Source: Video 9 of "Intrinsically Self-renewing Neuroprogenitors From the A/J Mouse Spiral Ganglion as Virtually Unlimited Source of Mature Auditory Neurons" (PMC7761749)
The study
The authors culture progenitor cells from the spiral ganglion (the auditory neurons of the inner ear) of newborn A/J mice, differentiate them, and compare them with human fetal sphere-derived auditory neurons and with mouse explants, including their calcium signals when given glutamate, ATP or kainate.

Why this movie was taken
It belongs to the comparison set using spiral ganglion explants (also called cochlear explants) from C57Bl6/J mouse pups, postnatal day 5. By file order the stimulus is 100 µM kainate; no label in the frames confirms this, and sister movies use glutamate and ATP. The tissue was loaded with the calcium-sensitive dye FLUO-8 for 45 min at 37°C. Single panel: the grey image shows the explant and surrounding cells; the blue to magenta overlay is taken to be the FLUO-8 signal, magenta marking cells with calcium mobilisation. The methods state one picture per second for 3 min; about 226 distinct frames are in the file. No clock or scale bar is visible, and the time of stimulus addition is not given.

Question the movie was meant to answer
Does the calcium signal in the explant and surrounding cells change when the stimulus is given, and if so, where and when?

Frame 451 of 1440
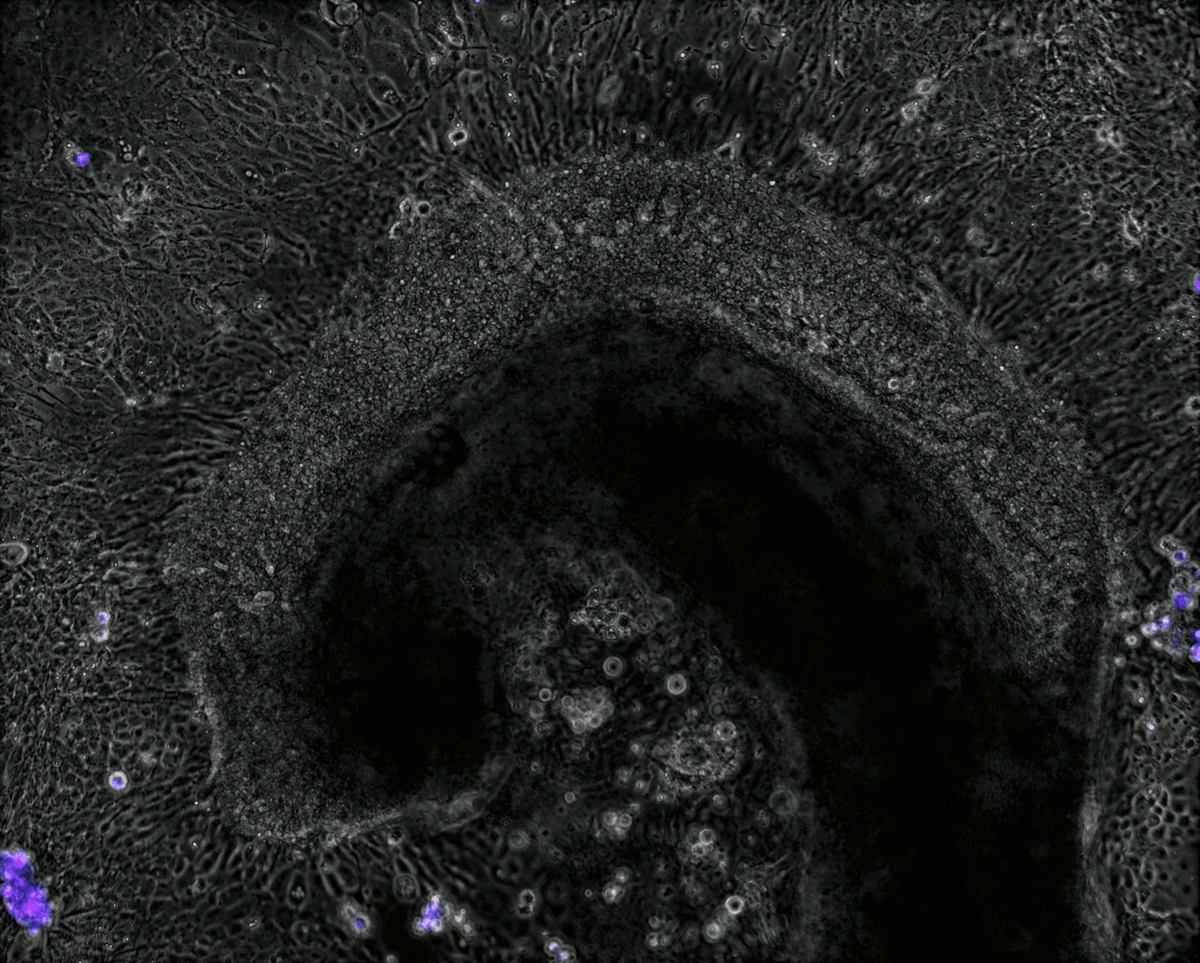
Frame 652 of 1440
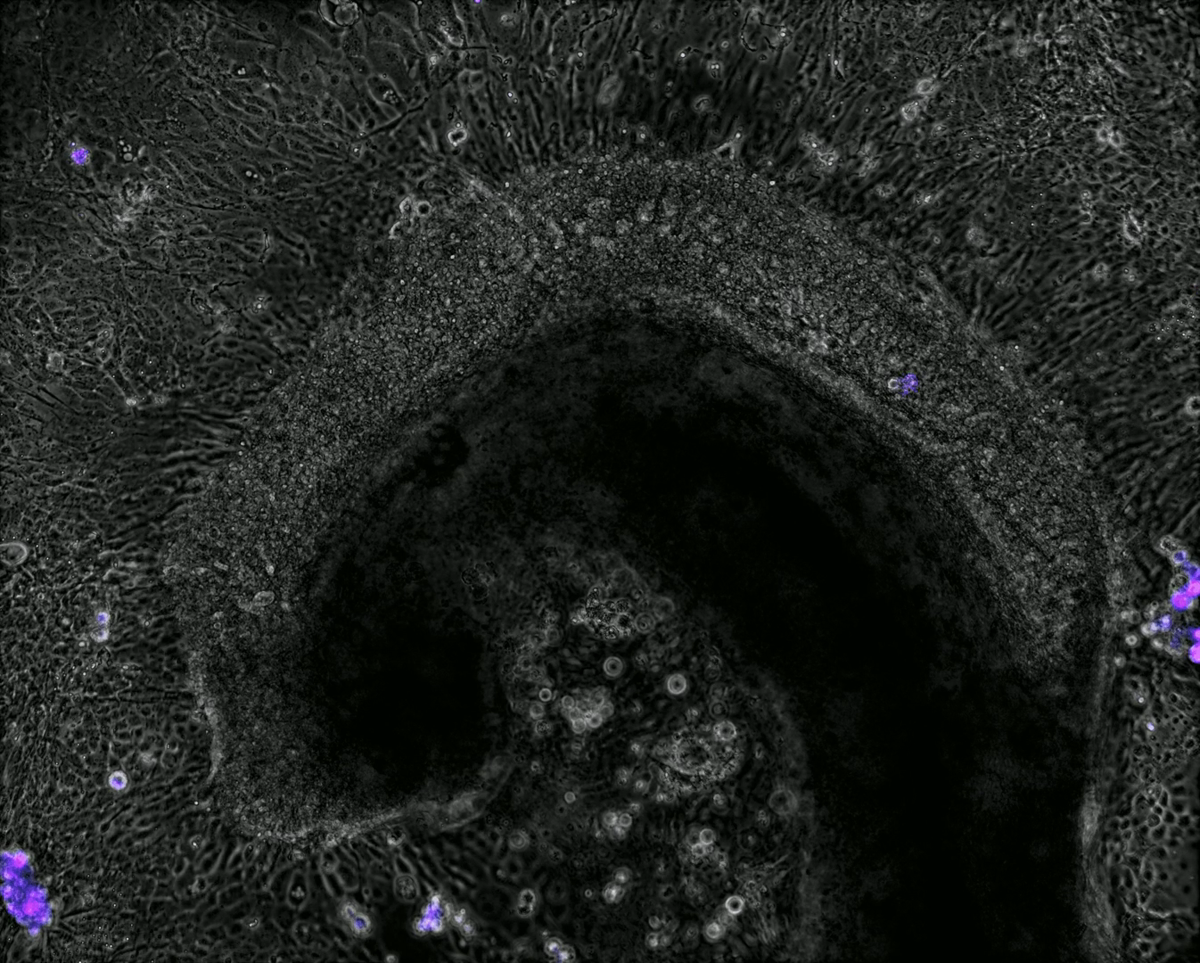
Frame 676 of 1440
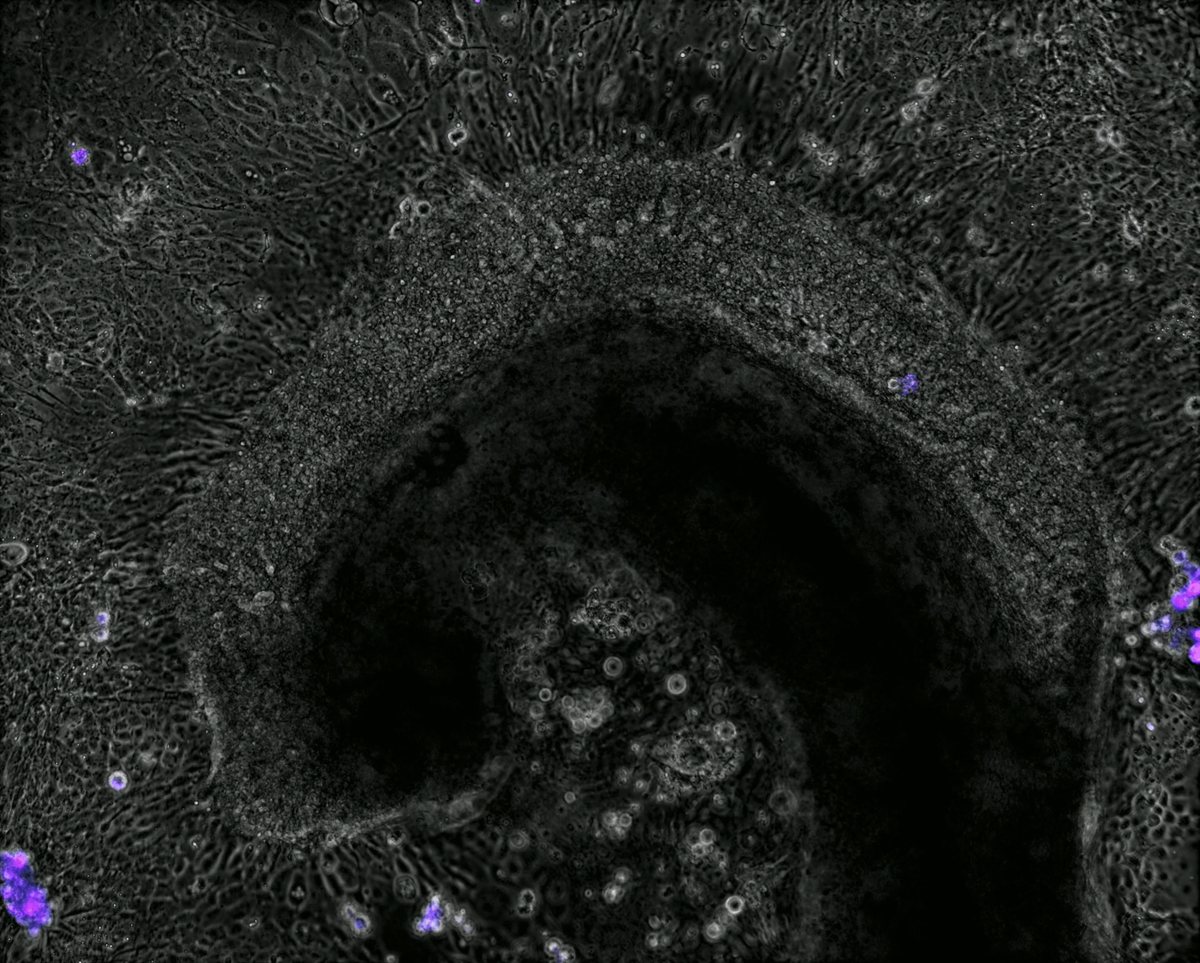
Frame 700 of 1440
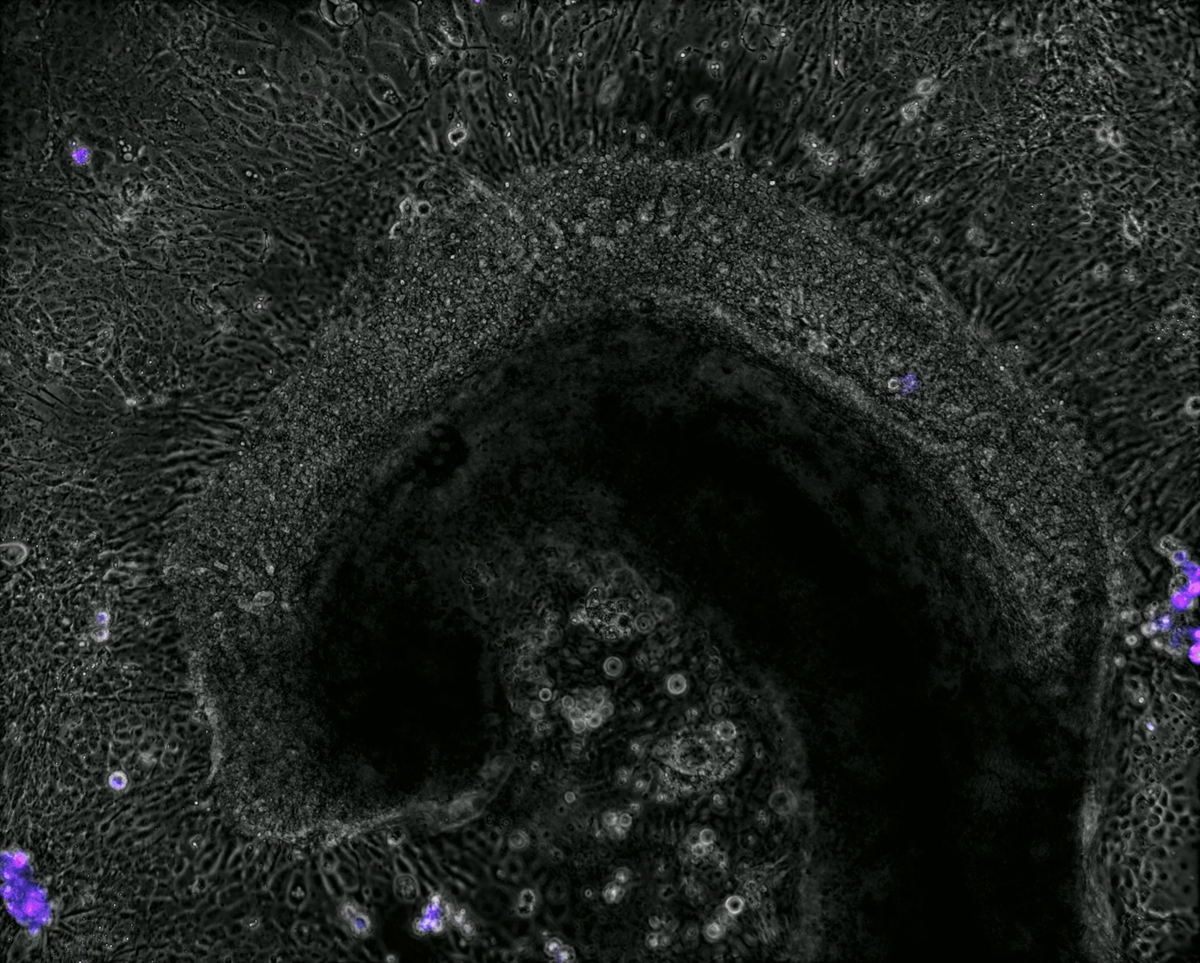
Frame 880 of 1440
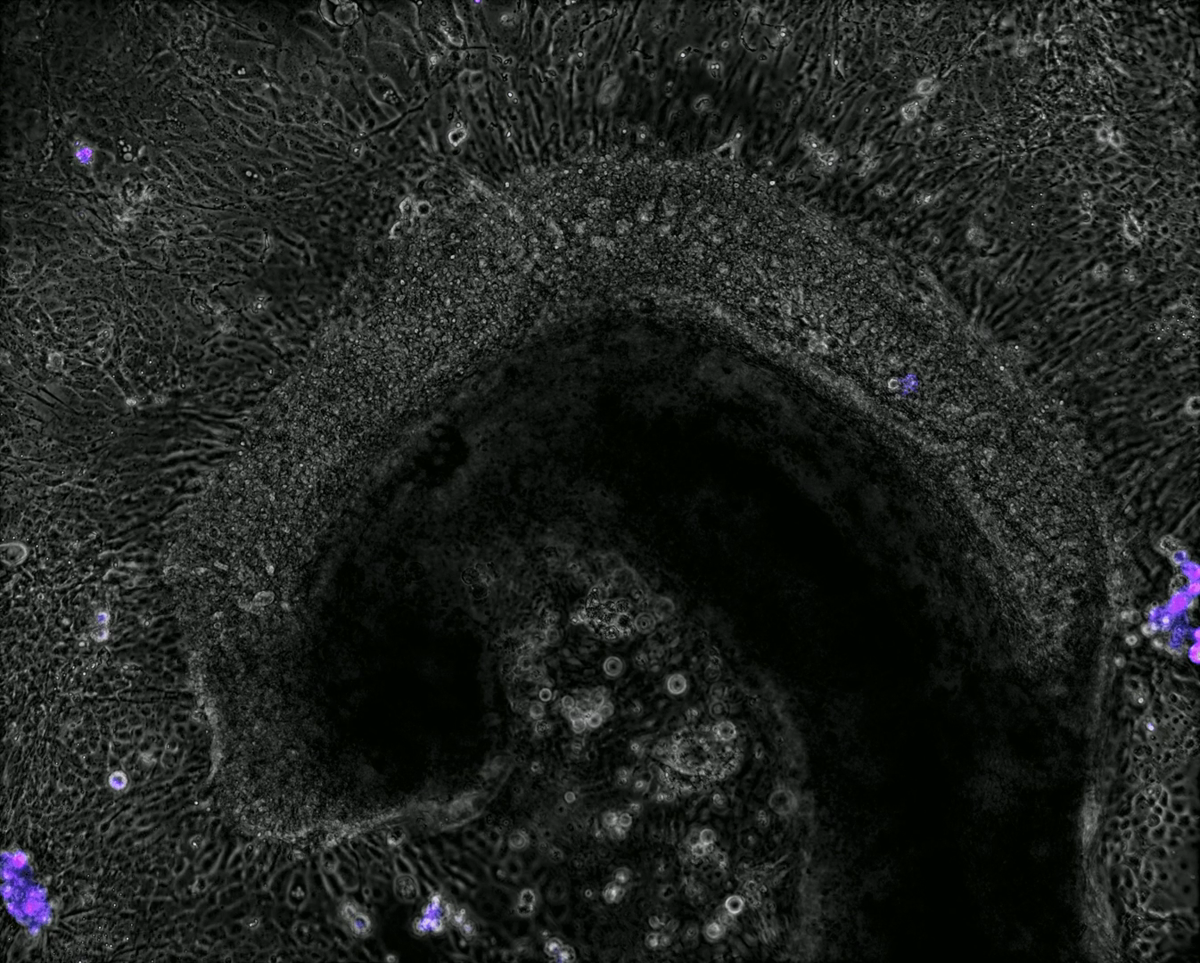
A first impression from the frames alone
A lone rim cell fires a slow calcium transient while every visible neighbour stays dark. Seen: the cell is dark at 451, faint at 531, near maximum at 572 and 613, then declines for the rest of the movie to a small residue. The tissue holds still and the adjoining rounded cell never crosses threshold. Known: spiral ganglion neurons carry AMPA/kainate receptors, and kainate desensitises AMPA receptors little, so a sustained drive would be expected from a neuron. Inference: this may be one of very few superficial, kainate-sensitive neurons. The decay, with no marked washout, would then need channel inactivation or strong clearance. The graded rise over about three images, rather than a jump, could instead point to a glial or store-based purinergic response, or to a deeper cell seen through tissue.

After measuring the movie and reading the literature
One rim cell lights after the view jumps
In one movie of mouse inner-ear tissue said not to react to kainate, 1 cell in the tissue rim lights up just after the view jumps and then fades unevenly; whether the drug, the disturbance or chance caused it cannot be told.

No vehicle, blocker, raw trace or cell marker exists for this movie, so the cause of the event cannot be tested. What can be said concerns 1 cell in 1 explant.

The explant is from a five-day-old mouse, by file order the kainate test. The file holds about 29 true images, each repeated for about 50 frames. The cell's site reads zero in all nine images before the field jumps by 109 pixels, when a lit control cell reads 125-131. In the first image after the jump it is within noise. It then rises to 24% and 100% of peak, holds for two images, falls to about 40%, climbs again to 56% and ends at 25%. The event is real, but the fade is not the steady decline first described.

Nothing 30 to 150 pixels away crosses the display threshold in 20 of 20 later images. Weaker rises would be hidden, because the overlay is cut off at zero. Nor is the cell alone in the field: a cluster of rounded cells at the flank brightens after the jump. Some of that step may be optical, since 4 of 5 lit spots that can be followed across the jump also brightened.

My best guess, at about 40%, is a calcium event in a non-neuronal or stressed cell, set off by the disturbance. Against it, the jump is only presumed to mark the addition. A brief optical disturbance in Video 4 was followed by no matching event at the 8 sites inspected, in different cells. A spontaneous event is next, at about 25%. The nearest published result is the single-cell, non-spreading calcium transient in Fluo-8-loaded cochlea of the same age; this one lasts longer on any reading of the clock. A kainate-sensitive cell is possible, since kainate acts on isolated ganglion cells, but one rim cell is weak evidence. None of the three other movies opened shows a match. Rise speed decides nothing, since the ATP explant includes cells as fast.

The paper says explants did not respond to kainate and does not mention this cell. Its Figure 7N appears, by eye, to be the first image after the jump: a lit speck at its right edge is where a spot is bright in that image alone after the jump. The rim cell is still dark there. The supplement adds no explant data. The still was therefore probably taken too early to show whether a later response occurred; the movie itself shows that most of the explant stayed below threshold. That is a modest by-product, and a new example of a known kind of event.

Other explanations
Spontaneous transient that happened to follow the jump, about 25%. For: single-cell transients are known at this age. Against: 0 in 9 pre-jump images and 0 of 287 sites active in the first 6 images of Video 7; but Video 8 has 6 of 447 active by image 6, where the addition time is unknown. Baselines are too short to exclude it.
Kainate-sensitive neuron or glial cell, about 15%. For: rises after the presumed addition; isolated guinea-pig ganglion cells respond to kainate, per a review. Against: 1 rim cell only; falls to 40% with drug presumably present; authors report no response.
Dying or leaky cell, about 12%. For: touches a rounded refractile cell; 25% persists. Against: stable phase texture; substantial recovery.
Display, focus or splice artefact, about 8%. For: 4 of 5 lit spots brighten at the jump. Against: this site goes from 0 to 57 one to two images later, and sharpness does not follow the trace.
A deeper cell seen through tissue is a question of location and is not excluded.

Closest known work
Nearest: PMC6077211 (opened by passages). Fluo-8 AM, P4/P5 mouse organ of Corti. Same: calcium transient confined to a single supporting cell, non-propagating (class 1, 8.5 ± 3.7 s, n = 12). Differs: acute organ of Corti, spontaneous, identified cells, no kainate, shorter. Left as new: only 1 longer, two-humped event in an unidentified cell of a cultured explant presumed to be given kainate.
PMC10899329 (opened by passages): isolated single epithelial cells, spontaneous autofluorescence transients, 9.5 s; type II afferent calcium after damage decays over 40-50 s. Differs: other signal, laser damage.
PMC8455828 (opened by passages): neonatal support cells, spontaneous transients often over 10 s. Differs: GCaMP5, no kainate.
PMC13162952 (opened by passages): review; kainate used as agonist in calcium imaging of isolated guinea-pig ganglion cells. Differs: dissociated cells.
PMC6788192 (not opened; search opening only): AMPA-receptor calcium transients in olfactory ensheathing glia.

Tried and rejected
Codec changes as events: each 50-frame block was taken as one image. Signal already at image 10: within noise. Cell drifting in or detaching: texture stable. Spreading wave: nothing at 30-150 px. Rise time as a receptor test: 10-80% rise takes a median of 3 images in Video 8 (central 80%: 1-10) and 8 in Video 7 (2-14); the rim cell takes about 1, within the Video 8 range, so it decides nothing. Lone or early sites in Video 4: 8 inspected; 3 are one-image blips at the optical disturbance, the rest are movement, shape change or already lit cells. The automatic "transient-like" counts in Videos 4, 7 and 8 (34, 138, 27) were dropped, because moving and bleaching cells inflate them. An automatic saturation scan of Video 9 gave 6 rising sites, of which 3 rise and fall; the rim cell is the only one in the rim.

